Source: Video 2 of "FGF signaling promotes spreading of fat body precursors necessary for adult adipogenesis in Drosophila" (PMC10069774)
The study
The authors film living Drosophila pupae during metamorphosis to study how the adult fat body (the fly's adipose tissue) develops, and use genetic manipulations to test which genes are involved.

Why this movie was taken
It is part of the tests of the GATA transcription factor Serpent (Srp). Two pupal abdomens are shown side by side in ventral view: control (left) and srp RNAi knockdown, labelled srp^i (right; which RNAi line is not stated). OK6-GAL4 drives GFP, shown in white, in the adult fat body precursors; in the right pupa it also drives the srp RNAi. Confocal projections of about 60 to 65 sections, 10x objective, about 23 °C; the methods give 4 min between time points for this type of recording. The clock is in hours after puparium formation (APF) and starts at 30:00; the recording lasts 6 h, to about 36 h APF. Yellow dots mark mitoses; the last frame is a graphic of dots on black, not a microscope image. No scale bar is visible in the supplied frames.

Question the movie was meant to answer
Where and how often do the precursors divide during these hours, and does knocking down srp make any difference?

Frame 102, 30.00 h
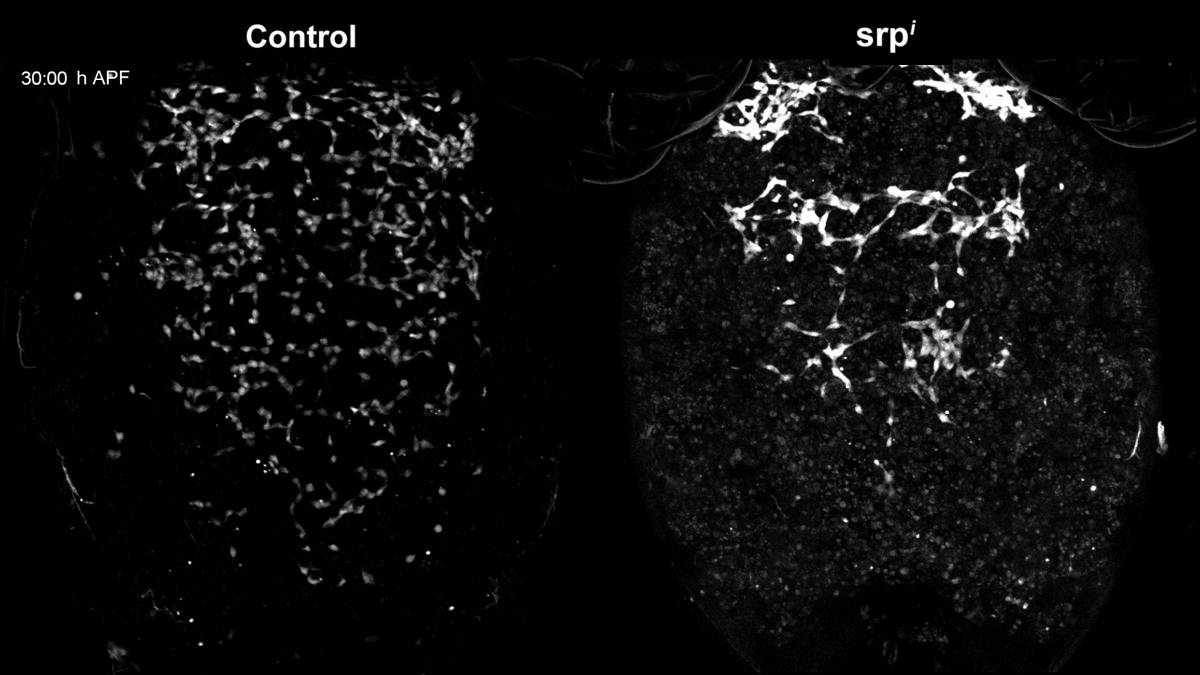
The fly is rebuilding its adipose tissue. Larval fat body cells persist into the pupa as free cells, while the adult fat body forms anew from small precursors that must spread beneath the abdominal epidermis, multiply and then differentiate into lipid-storing adipocytes. In an earlier control recording from the same study, precursors enter the abdomen from the thoracic end between about 16 and 25 h APF. Serpent, a GATA factor, is needed to form the embryonic fat body [PMC8844375]; the knockdown asks whether these adult precursors also need it, here for division.

At 30 h APF, control precursors already occupy most of the ventral abdomen as a loose mesh of many small, spindle-shaped or short-branched cells, densest anteriorly and thinning toward the tail. The srp-knockdown precursors are far fewer, by a rough count less than half: they crowd into two anterolateral clumps, a transverse band and sparser groups behind, joined by long processes, with large empty areas between.

The defect therefore predates the recording. Too few immigrants, too little earlier division, poor dispersal or cell loss could each explain it, and fewer cells will also mean fewer mitoses unless counts are normalised. The faint round bodies behind the knockdown cells are only about 6 to 8 µm across, too small for whole larval fat cells and of unknown identity; their visibility suggests different display gain, so GFP brightness is not safely comparable. No mitoses are marked yet.

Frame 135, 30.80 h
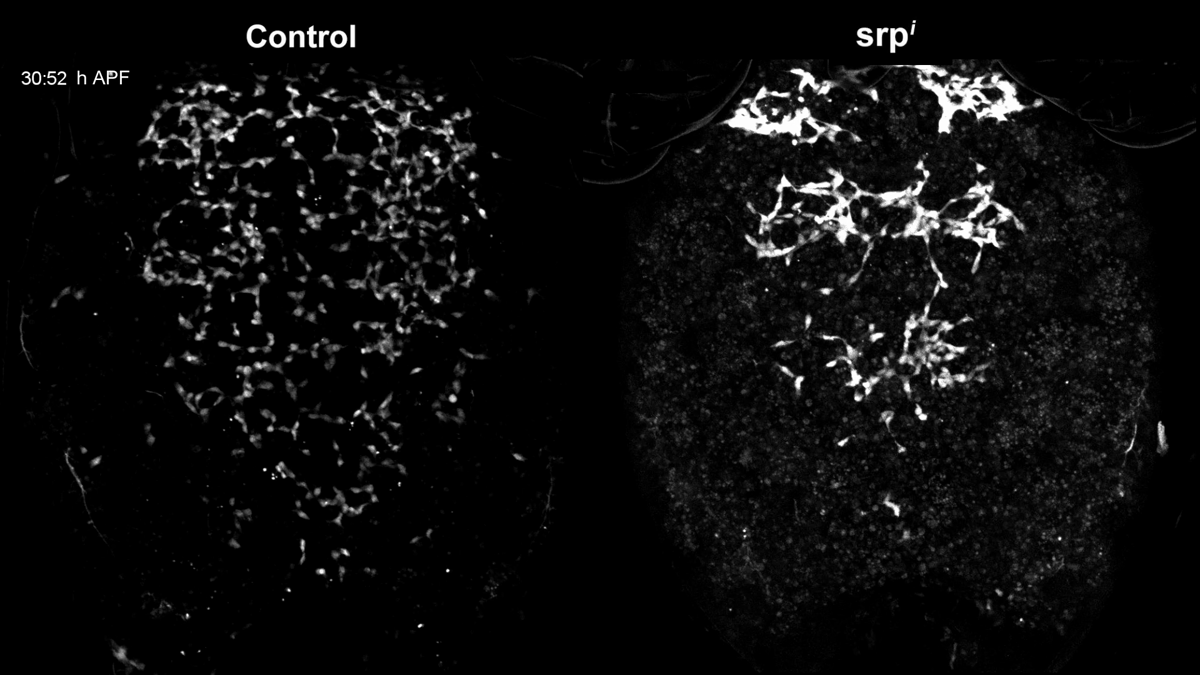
Srp-knockdown precursors are already drawing toward the midline, so losing Serpent has not made the cells immobile or random. Over these 52 minutes lateral knockdown cells drift inward at about 1 to 1.3 µm per 4 minutes; the two anterolateral clumps approach each other and the transverse band narrows. Cells in the band extend and retract processes and regroup from long strands into a tighter mesh. One link to the group behind is lost, while on the other side cells line up into a new bridge, and the star-shaped posterior group breaks into separate cells. The empty zones in front of and behind the band persist. That weakens simple immobility as the cause of the shortage.

Control precursors shuffle within a mesh that stays broadly even and narrows only slightly at its edges, and a few spindle-shaped cells now lie lateral to it.

One knockdown cell divides early: a bright, round cell between the band and the posterior group pinches into two equal lobes at 30:08. An isolated cell near the posterior midline also rounds up around 30:40, then lengthens without clear separation, so shape change is likelier there. No dot marks either event.

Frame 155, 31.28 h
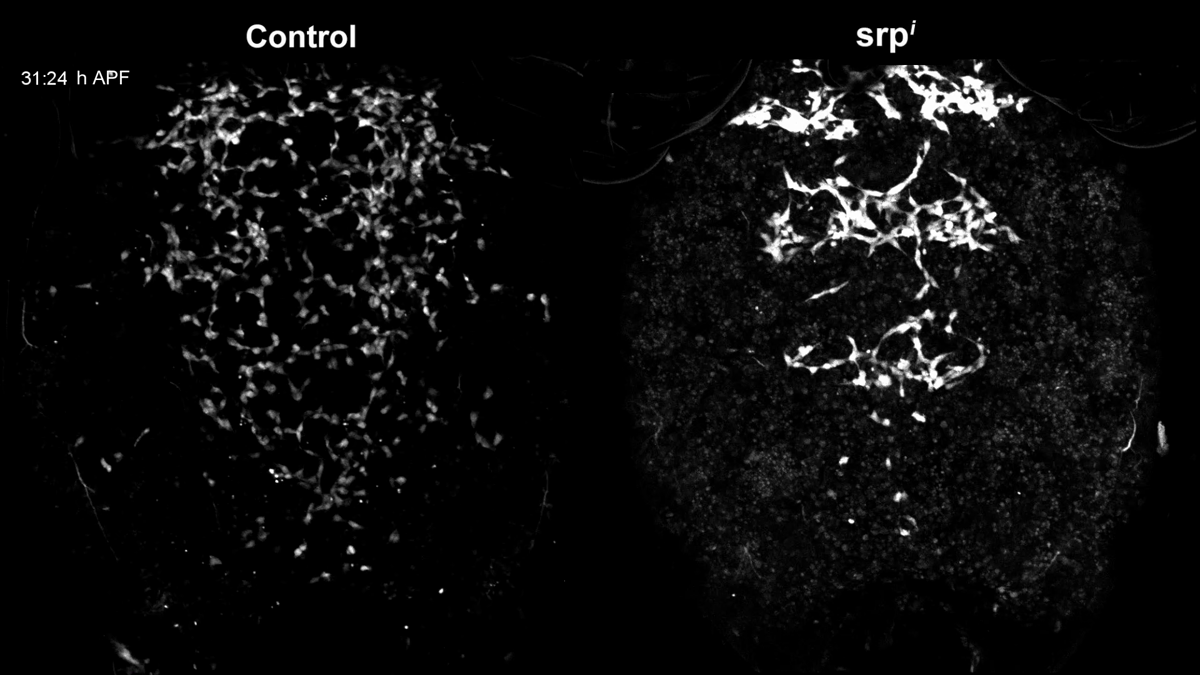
Precursors in both pupae are now gathering toward the ventral midline. Over these 32 minutes lateral control cells begin to move inward, by about 1.4 µm per 4 minutes, and the broad mesh starts to narrow, most clearly toward the tail. Knockdown cells go on doing the same: the anterior clumps come closer together and the band shortens. The inward step is therefore shared, and empty flanks at this stage are not in themselves a defect.

Srp-knockdown precursors keep making and breaking contacts as they gather. The crowded posterior group opens into a loop of cells joined end to end around empty spaces. The bridge to the transverse band, still continuous at about 31:12, then parts. A spindle-shaped cell on the other side, already free of the band, remains alone in the gap, while the band sends a long process forward toward an anterior clump without clearly joining it.

Several small, compact knockdown cells now lie scattered near the posterior midline, where fewer were visible before. Division, arrival or movement into the projected depth could explain them. A few control cells lie beyond the mesh's lateral edges. No mitosis is marked in either pupa.

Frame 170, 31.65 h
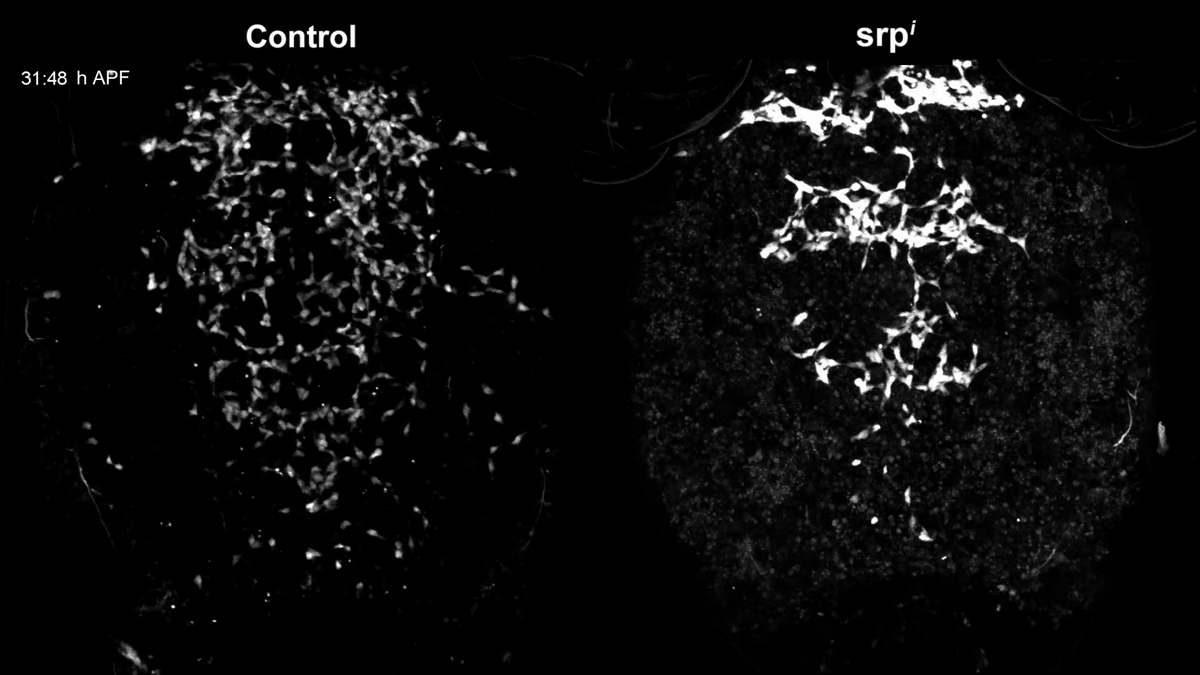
Precursors converge faster: over these 24 minutes control cells beside the midline move inward by nearly 2 µm per 4 minutes and the mesh narrows visibly, while knockdown cells move inward at a somewhat lower rate and the two anterior clumps close almost all of the gap between them. The few control cells in lateral files beyond the mesh make no net outward progress, so these files are mostly cells left outside as the rest draw in, with some possible migrants among them.

Srp-knockdown precursors also rebuild a contact they had just lost. The strand behind the transverse band extends posteriorly while cells of the posterior group gather toward the midline, and by 31:44 they form a continuous bridge. The posterior loop loses its closed outline as its lateral cells shorten and separate. In front of the band, the forward process proves to include at least one cell, which curls and comes free without clearly joining the anterior clump. The lone spindle cell shortens into a compact oval, perhaps a retracted tail or early mitotic rounding. One edge of the band reaches laterally against the general inward flow. No mitosis is marked in either pupa.

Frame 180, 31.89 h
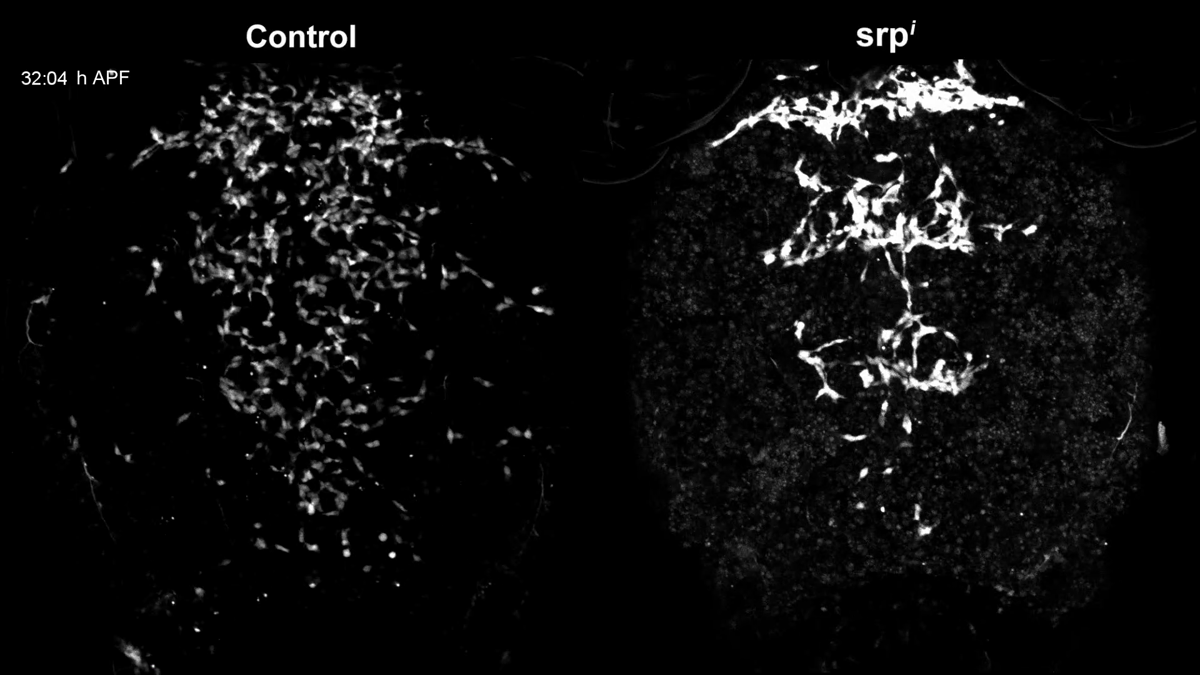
Precursors are converging at their fastest: over these 16 minutes control cells at the sides of the mesh move inward by roughly 2.5 µm per 4 minutes, and the srp-knockdown's two anterior clumps meet at the midline by about 31:52 and stay joined. Serpent loss therefore leaves this gathering step working.

Srp-knockdown precursors keep some contacts while remodelling others. The new bridge behind the transverse band persists and straightens, perhaps under tension, while part of the posterior group reopens into an arc around an empty space. The compact cell lateral to that group ends beside a process from its neighbours. It shows no clear split into two daughters, so process retraction followed by renewed contact now seems likelier than mitosis. Ahead of the band, two free cells come together and lie crosswise, still short of the anterior clumps. At one lateral edge a leading cell separates from the band between 32:00 and 32:04, moving outward against the main flow.

Control precursors keep sparse lateral files on both flanks, beyond the converging mesh. Near its tail two cells lose their processes and become round between 31:52 and 32:04, as cells do on entering mitosis, but no division is marked in either pupa.

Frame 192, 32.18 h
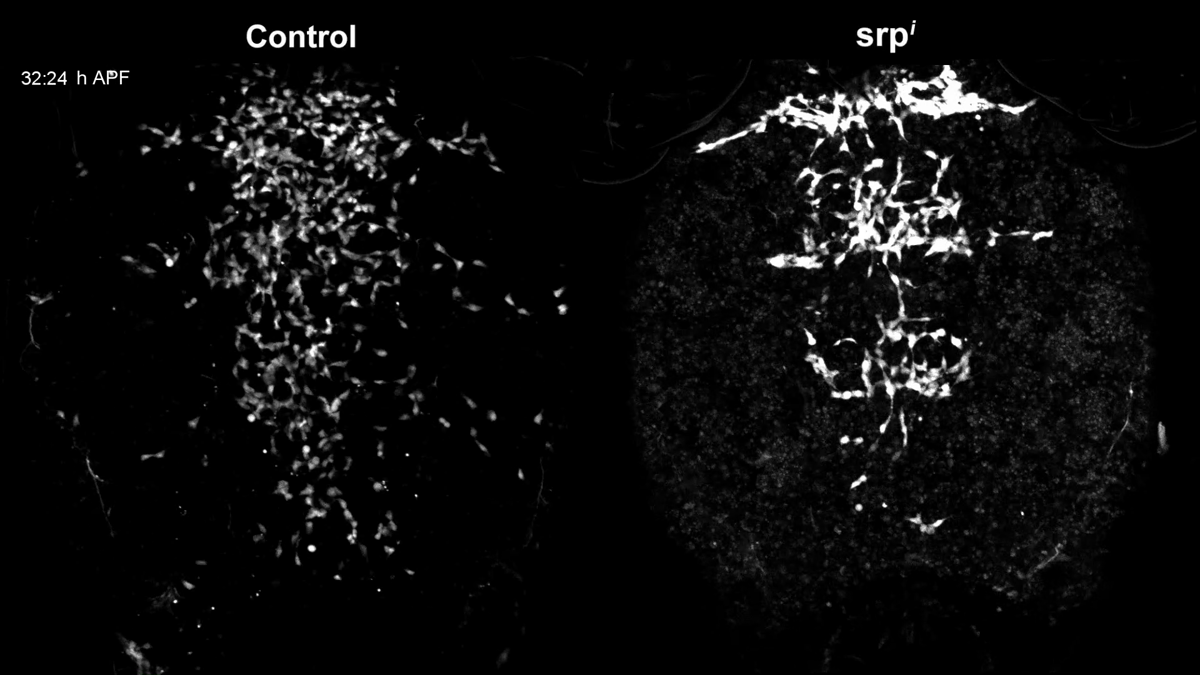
Control precursors near the tail divide: of the two cells that had rounded up, one splits into two lobes at 32:08 and the other changes from round to paired by about 32:16. Meanwhile the central mesh narrows and grows denser because cells keep moving inward toward the midline, which leaves the sparse lateral files standing more clearly apart.

Srp-knockdown precursors also keep gathering, and they begin to narrow the gap between their anterior group and the transverse band. Over these 20 minutes, cells at the rear of the anterior group extend several processes tailward, while the free pair ahead of the band becomes a single elongated profile beside its forward edge. The bridge behind the band thins but persists, and posterior cells reconnect around open spaces and stretch tailward. The breakaway lateral cells move slightly farther out, strung along a thin process, but no stream follows; control flanks also gain little at this stage.

Behind the posterior group, one elongated cell gives way to two compact, adjacent bodies. That could be a division, though it was not clearly round beforehand, and convergence or a dumbbell-shaped cell would look similar. No dot marks any of these events.

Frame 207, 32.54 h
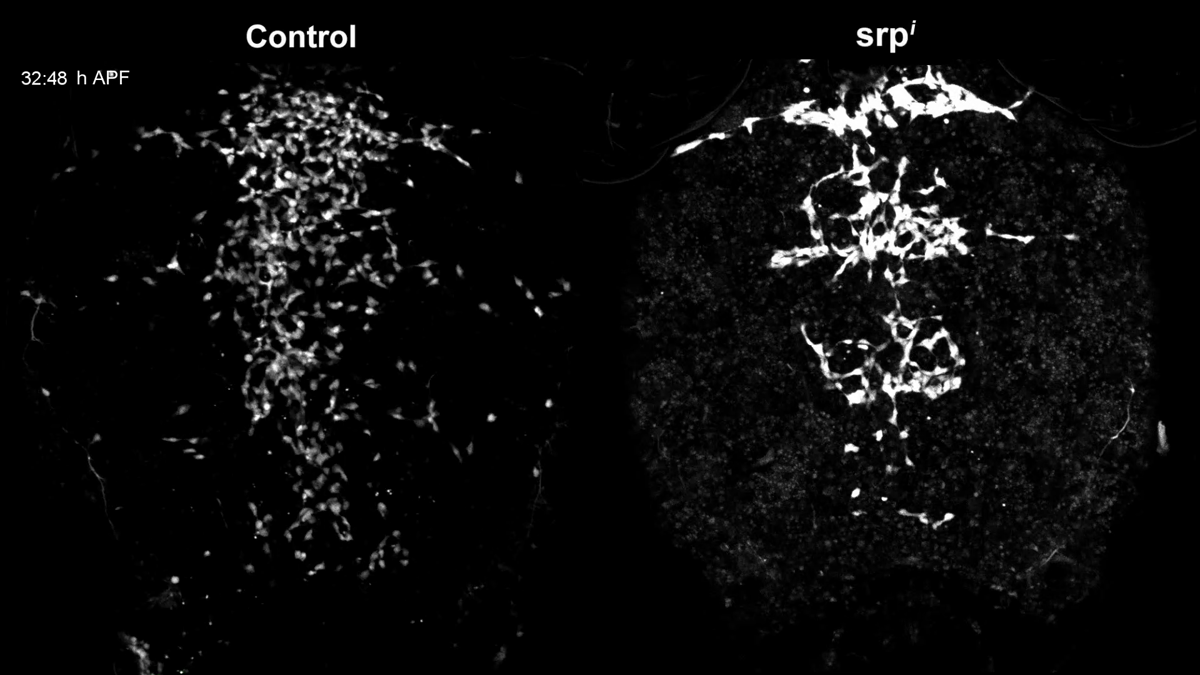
Srp-knockdown precursors divide even in the sparsest group. A far-posterior cell that had stayed round for about half an hour splits at 32:36 into two small bodies that then flatten side by side; two more round cells lie nearby at the same time.

Farther forward, cells close the gap ahead of the transverse band. Over these 24 minutes, cells behind the anterior group move or stretch tailward near the midline, meet forward-reaching band cells, and form a continuous column by 32:48. Along one side of the band, curled cells link end to end into a long arc around an empty space, and the posterior group again shows ring-like outlines. Such open loops suggest that cells hold on to neighbours while pulling apart, probably because too few are present to fill the area.

Some outward movement continues: one anterior tip extends, and the outermost breakaway cell advances as its link to the cell behind is lost. The two compact bodies behind the posterior group now appear as one profile, so that possible division stays unresolved.

Convergence slows in both pupae. Control precursors remain as single cells and short files on both flanks of the dense mesh, which now also drifts tailward. No dot marks these divisions.

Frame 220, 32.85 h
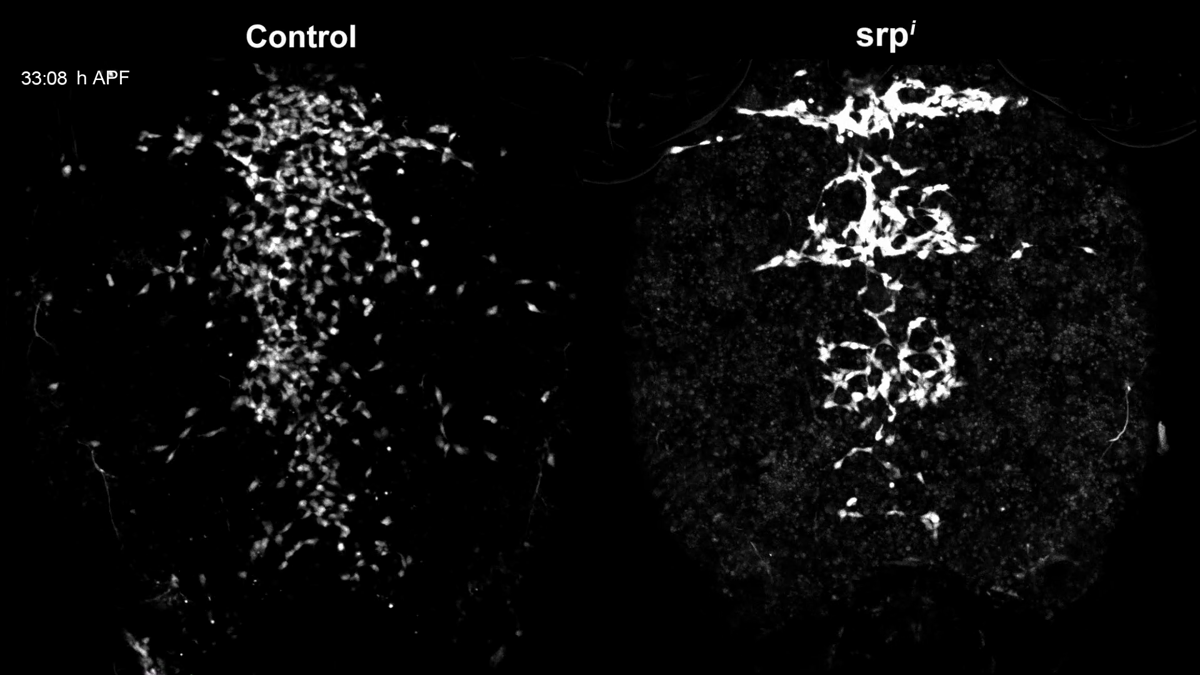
Srp-knockdown precursors again lose and remake their links, so the closed column ahead of the transverse band proved temporary. It parts by about 33:00, and by 33:08 band cells reach back to the anterior group with fine processes at most. The bridge behind the band also breaks, then re-forms by 33:08 as small cells from both sides join around an open space. Meanwhile the band's midline cells consolidate into a thick strand, and the posterior group draws in a lateral arm and forms tighter rings. Contact-making looks intact, but it yields loops and cords without filling territory. On the flanks, the outermost breakaway cell moves slightly farther from its shortened follower, and the anterior group's lateral tip cell detaches, leaving a thin trail.

Control precursors have nearly finished gathering at the midline; inward movement almost stops and lateral cells show no net direction. Some of these lateral cells divide: in a round pair on the rear flank at about 32:52, one splits into two lobes at 33:04, and the other elongates and then looks two-lobed by 33:08. Two more cells beside the mesh become round by 33:08. Cells already out on the flank can therefore enter mitosis. No dot marks these events.

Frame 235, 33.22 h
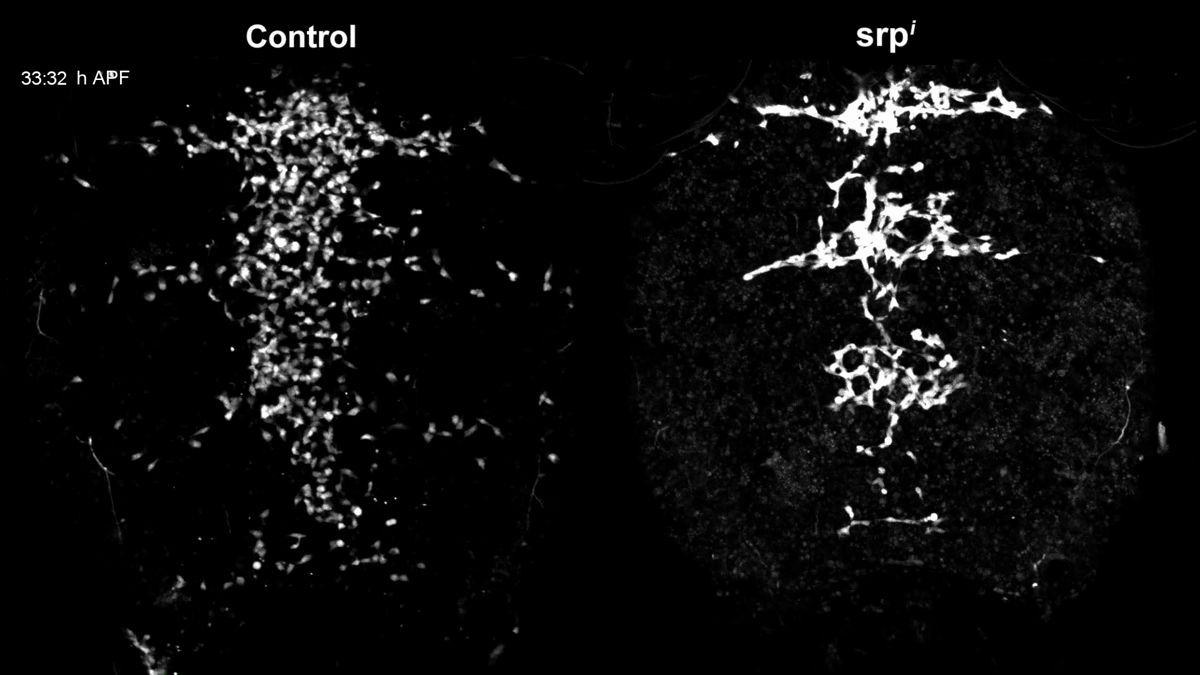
Control precursors are at a turning point between gathering and spreading. Over these 24 minutes inward movement has ended and lateral cells show no net outward movement yet, but those beside the mesh now sort into transverse files at roughly three levels, separated by emptier flank. The spacing looks segmental, so local tissue cues probably arrange them. Two cells that had rounded beside the mesh split into pairs at 33:16 and 33:20, so proliferation continues outside the midline.

Srp-knockdown precursors show slight outward movement at levels resembling the front two. One lateral arm of the transverse band lengthens; on the other side, band cells extend to rejoin the lagging breakaway cell while the outermost cell moves on and thins. This weakens a complete loss of directional cues.

Elsewhere, knockdown contacts are still short-lived. Band cells briefly reconnect with the anterior group around 33:20, but by 33:32 that link has parted and the long arc has thinned and broken. The posterior rings reshape into smaller meshes, and two far-posterior bodies become linked across the midline. No mitosis is marked in either pupa.

